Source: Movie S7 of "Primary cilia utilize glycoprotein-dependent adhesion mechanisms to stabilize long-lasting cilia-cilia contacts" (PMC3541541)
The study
The authors examine whether primary cilia of neighbouring mammalian cells touch one another, and use cultured MDCK (dog kidney epithelial) cells to study the nature of such contacts.

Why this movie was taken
It is one of several acute treatments meant to test what holds touching cilia together. Live MDCK cells grown on a transwell filter and expressing SmoYFP (a fluorescent membrane protein used here to show cilia; cell bodies are also visible) were searched for cilia in contact. The filter was then moved into 0.05% trypsin (a protease) and 0.53 mM EDTA (a chelator) in Hank's buffered saline, and the same cells were found again and filmed as z stacks. Single panel; the colours appear to be a false-colour intensity scale, but this is not stated. The printed clock runs from 00:00 to 01:02, most likely hours:minutes (45 frames, about 1.4 min apart). Time zero relative to the start of treatment is not stated. No scale is given.

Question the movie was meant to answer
What happens to the cilia, their contacts and the cells during trypsin and EDTA treatment?

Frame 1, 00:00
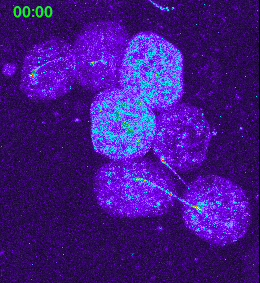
These MDCK cells are kidney epithelial cells that, on a filter, normally form a sheet sealed by tight junctions and held together by calcium-dependent E-cadherin. Each typically raises one primary cilium from its apical surface: a microtubule axoneme, anchored by a basal body and wrapped in specialised membrane where SmoYFP concentrates. Trypsin cuts exposed protein, while EDTA removes the calcium that cadherins need. The treatment therefore asks whether touching cilia are held by adhesion of the same vulnerable kind as the cell junctions.

At this point the cilia are intact and at least one contact appears to persist. The lowest cell and its neighbour toward the lower right each have a SmoYFP-rich spot, probably the ciliary base, and a continuous thin line spans the gap between them, most simply two cilia joined at or along their tips. A third cilium reaches from the cell above toward the same neighbour, but contact is unclear in this view. Two other cells carry separate cilia, and the two brightest cells show none distinctly, perhaps hidden by their strong cell-body signal.

The labelled cells have smooth, partly rounded outlines with some gaps. Junctions may already be loosening, but unlabelled neighbours could occupy the dark spaces, and treatment may have begun earlier.

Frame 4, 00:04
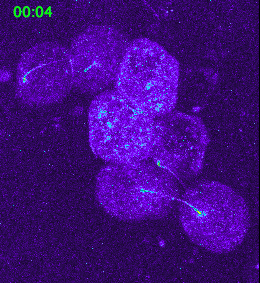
The ciliary link outlasts these first minutes of treatment: the lowest cell and its neighbour are still joined by an unbroken, though fainter, thin line of SmoYFP. The line goes from nearly straight to a gentle arc. A small bright dot sits near mid-span from the first frame on, perhaps where the two cilia meet or overlap. Their bases come about a tenth closer, mainly because the lowest cell's base shifts toward its neighbour, so slackening may explain the new shape without any loss of contact.

The third cilium also changes from nearly straight to bowed while its visible end stays near the same neighbour's edge. That suits a flexible shaft held at its tip, but fluid motion or a tilting base could do the same.

The cells neither separate nor round up clearly, so the sheet has not visibly come apart. SmoYFP dims by about 40% in cell bodies and also falls in the cilia, most likely by photobleaching, so the fading is not evidence that trypsin is removing the protein.

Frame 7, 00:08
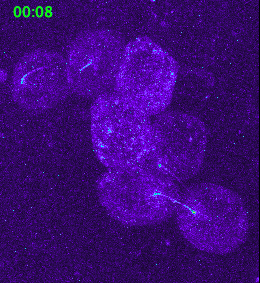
The contact between the lowest cell's cilium and its lower-right neighbour's withstands substantial movement under trypsin and EDTA. The two ciliary bases draw steadily closer, by roughly a third, yet a continuous SmoYFP line still joins them. Both bases shift further than their cell outlines, so the apical surfaces are probably tilting or their cortex rearranging as calcium-dependent adhesion weakens. The joined cilia could also be pulling their bases together, but the movie does not measure force.

The earlier slackening idea now looks incomplete, because the line stays fairly straight rather than buckling into the shorter gap. The cilia may be sliding into greater overlap or tilting out of the viewing plane; true shortening is less certain.

The third cilium swings and then straightens again, and although faint it can still be traced to the same neighbour's edge at 00:08. Its end therefore stays near that cell while its shaft moves, which suits a held tip without proving it. The labelled cells shift slightly but remain grouped, without widespread detachment. SmoYFP keeps dimming overall, consistent with bleaching.

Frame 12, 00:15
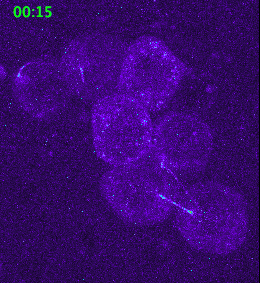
The contact between the lowest cell's cilium and its neighbour's persists while the cells around it begin to round up. Their SmoYFP line stays unbroken but changes from a gentle arc to a straight, about a quarter shorter span as the bases draw closer. At 00:14 a short faint strand runs from the link back past the lowest cell's base across that cell. This is what the neighbour's cilium would look like if its tip had slid beyond its partner's base, so increasing overlap gains some support, although tilting in depth could also shorten the span.

The third cilium is clearest at 00:12, when it reaches the same neighbour's edge, which again favours a held tip without proving it. By contrast, the apparently unpaired cilium on the upper middle cell swings steadily through a wide angle as its base shifts, so its shaft or apical surface is free to reorient.

The central cell becomes rounder, and the leftmost cell's ciliary base moves toward its margin as the body shifts the other way, suggesting the cell is rolling. Calcium loss and proteolysis are probably weakening junctions and filter attachment, letting cortical tension round the cells. The upper bright cell keeps a pointed corner, perhaps still anchored to an unlabelled neighbour.

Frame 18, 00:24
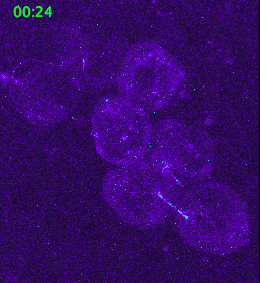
The contact between the lowest cell's cilium and its lower-right neighbour's still holds, but the bases have stopped drawing together. Their SmoYFP line keeps roughly the same length while pivoting to a steeper angle as the neighbour's base shifts. The joined pair therefore turns as a unit, probably following apical surfaces that reorient as the cells round up. This constant span gives no sign of further sliding or shortening.

The third cilium bows and then straightens, now appearing to end short of the neighbour's edge. That weakens my held-tip reading, though its end may be too faint or out of plane.

The upper middle cell's unpaired cilium hooks briefly and then looks short and straight again, so it is probably tilting in depth. The leftmost cell's body moves away from its arched cilium, while the cleft between the upper bright cell and the cell beside the central one widens. Cell–cell or filter adhesion is probably still yielding, although most labelled cells remain clustered.

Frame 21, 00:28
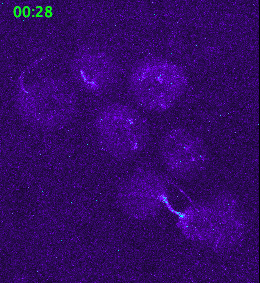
The joined cilia stay connected as their bases resume drawing together, ending my earlier pause. The SmoYFP line between the lowest cell and its neighbour shortens by almost a third, staying fairly straight until it thickens and sags into a curve at the end. That slack argues against strong tension now. The cilia are probably overlapping more or tilting in depth, carried by cells whose shape is changing.

The cell profiles abruptly become smaller and separate between 00:25 and 00:26, while several cilia become clearer, so the imaged depth probably moved toward the apical side. The gaps therefore cannot be read as sudden detachment, though small, round profiles suit domed cells with weakened junctions.

The third cilium now extends as a thin arc to the neighbour's edge and slightly over it, so its apparent shortfall at 00:24 was probably a faint or out-of-plane end. A second contact is plausible again. Its basal spot drops out of view with the change in depth, leaving only the shaft to follow. The upper middle cell's cilium shows as a longer hook, supporting earlier tilt rather than shortening. The leftmost cell's cilium, until now arched along its own cell, begins to swing outward, so nothing visible is holding its far end.

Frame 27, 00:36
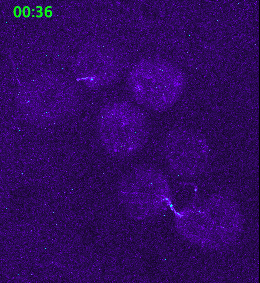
The paired cilia keep their contact, and side-by-side overlap now explains the shortened span better than tilt alone. The SmoYFP-rich link between the lowest cell and its neighbour stays continuous and short, losing its sag, while a thin process is traceable from 00:29 from the lowest cell's base back across that cell. From about 00:32 a second thin strand leaves the link's other end and curves over the neighbour. Each is probably the distal part of one cilium, lying along its partner and passing beyond that partner's base. Contact would then run along the shafts, not just at the tips, though extra faint cilia could look similar.

The third cilium bows outward from 00:32 into a sharp bend beside a bright dot that was already present on its straighter shaft. Its far side now descends toward the strand lying over the neighbour, so it may be touching another cilium rather than the cell surface, though crossing at different depths would look the same. Buckling suits a shaft held at both ends, but the faint ends leave this open.

By contrast, the upper middle cell's cilium pivots sideways and the leftmost cell's swings outward as it straightens. These apparently unpaired shafts reorient freely, while the rounded cell bodies barely move and stay clustered.

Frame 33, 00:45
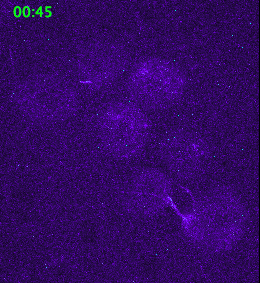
The joined cilia still hold, and side-by-side overlap gains support because strands now extend past both bases at once. Up to 00:41 the thin process running back across the lowest cell is a smooth continuation of the bright SmoYFP link, and at 00:38–00:41 the strand from the link's other end runs well out over the neighbour. Each cilium probably passes its partner's base, doubling the membrane signal between them, though other cilia could contribute. The link then straightens and lengthens by about a quarter as both strands fade. The shafts may be sliding toward less overlap, but a focus shift that also blurs the cells could explain this.

The third cilium's far side comes down onto the strand over the neighbour and meets it in a T, clearest at 00:38–00:42. Its second contact may therefore be with the lowest cell's cilium, making a three-cilium connection, although a flattened view cannot exclude simple crossing. The shaft also relaxes from its sharp bend into a smooth arc, so the buckle was elastic rather than a break, and its bright dot ends nearer the lowest cell.

The rounded cells stay clustered, suggesting residual attachment. The unpaired cilia only tilt and flicker in visibility.

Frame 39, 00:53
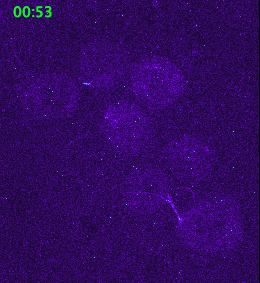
The joined cilia remain in contact, and the strands past their bases return, so my idea that they were sliding toward less overlap at 00:45 now looks unlikely. The SmoYFP link stays continuous and pivots more steeply as the neighbour's base shifts. It shortens modestly around 00:48–00:51 and then recovers, which suits tilting or a small reversible slide. At 00:53 the link forks at the lowest cell's base: one arm ends there, while a thinner one runs back across that cell. This is what two shafts lying side by side and then diverging would look like, with the thinner arm probably the neighbour's distal cilium. A strand also extends over the neighbour at 00:46.

The third cilium fades to little more than its dot, then reappears as an arc reaching the neighbour's edge, so it was probably dim or out of plane rather than cut.

The leftmost cell's cilium swings to a more slanted angle, and the upper middle cell's briefly foreshortens almost to a spot, consistent with free tilting. The rounded cells barely move, so junction loosening seems to have largely run its course here without detaching them.

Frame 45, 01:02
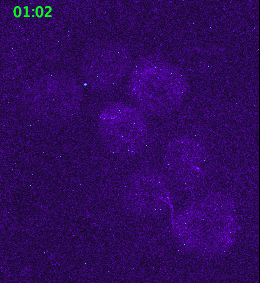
The paired cilia still appear joined at the end of about an hour on this clock. Whatever holds them resists conditions that should defeat ordinary cadherin adhesion: in other work, chelating calcium with EDTA greatly increased cleavage of E-cadherin by a different serine protease (PMC4895972). Their SmoYFP link keeps a similar span but pivots more steeply as the neighbour's base and cell body shift toward the lowest cell. It ends dimmer and slightly curved, still forked at the lowest cell's base. The neighbour's basal spot is lost only in the last frame, so tilt or focus is likelier than severing.

A protease-resistant glycoprotein bond or a sheltered protein could explain this endurance. Joined membranes are less likely, because in the study's two-label stack touching cilia lie side by side with each base keeping only its own label; that was a different pair without this treatment.

The third cilium's arc reappears at 00:59–01:01, then fades, leaving its contact unresolved. A diffuse SmoYFP-rich patch shifts along the margin of the cell above; it could be a ciliary base, a membrane fold or vesicles. The upper middle cell's unpaired cilium hooks, then shrinks to a bright spot, probably viewed end-on. The rounded cells stay clustered, so some anchorage survives too.

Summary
MDCK cells anchor each primary cilium by a basal body at the apical surface, while calcium-dependent cadherins help hold neighbours together. Trypsin with EDTA attacks exposed protein and removes that calcium. At 00:00, SmoYFP shows the lowest cell and its lower-right neighbour linked by a continuous line, most simply two touching cilia. By 00:28 their bases lie only about a third as far apart, yet the line persists. It then pivots with modest length changes as the cells turn. A strand passes beyond the lowest cell's base briefly at 00:14 and clearly from 00:29, and another extends over the neighbour from about 00:32, suggesting that the shafts overlap side by side. From about 00:15 some cells round and shift, probably as junctions and filter attachment weaken, but they stay clustered. The abrupt shrinkage of profiles at 00:26 is probably partly a focal change. Apparently unpaired cilia swing and tilt throughout. A third cilium bends sharply from 00:32 to 00:39, relaxes by 00:45, and at 00:38–00:42 appears to meet the strand over the neighbour. SmoYFP dims everywhere, mostly in the first 15 minutes and probably by bleaching, and the link is faint but still traceable at 01:02.

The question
The movie answers partly. One ciliary contact appears to survive about an hour in trypsin and EDTA while its cells round and move (00:00, 00:08, 00:28, 00:45, 01:02); the neighbour's base is indistinct at the end. No cilium is clearly severed or shed, although several fade or leave view. The cells loosen without dispersing. Calcium-dependent or trypsin-exposed adhesion is therefore unlikely to be the sole support. The study's EGTA movie agrees: cells round up while ciliary links last more than an hour. A sheltered protein or a resistant glycoprotein remains possible; joined membranes are less likely, because a two-label stack from the study shows touching cilia side by side with separate labels. The sample here is one clear pair, the third cilium's contact is unresolved, and the movie has no untreated cells or independent proof that the treatment worked at the cilia.

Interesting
First, the paired bases approach while their link stays fairly straight, and strands extend past both bases. The contact may slide, letting cilia remain joined as cells move. I am moderately confident of overlap, less so of sliding. Labelling the two cells' cilia differently during the trypsin treatment, with a basal-body marker and fast z stacks, would test it.

Second, the third cilium bends sharply at 00:32–00:39 and relaxes by 00:45 while its far side meets the strand over the neighbour. A flexible axoneme compressed between two held ends, one of them on another cilium, could do this; in the EGTA movie a third cilium joins a linked pair. An out-of-plane tilt and a simple crossing could mimic it. Confidence is low to moderate; three-dimensional tracking, then laser cutting near the tip, would reveal restraint and recoil.

Third, ciliary bases shift relative to their cell outlines, notably in the lowest and leftmost cells. The apical cortex may be rotating as adhesion fails, or linked cilia may pull their bases. Movement in an apparently unpaired cell favours rotation, with moderate confidence. Tracking basal bodies and cortical actin, with and without myosin inhibition or cutting the link, would separate these.

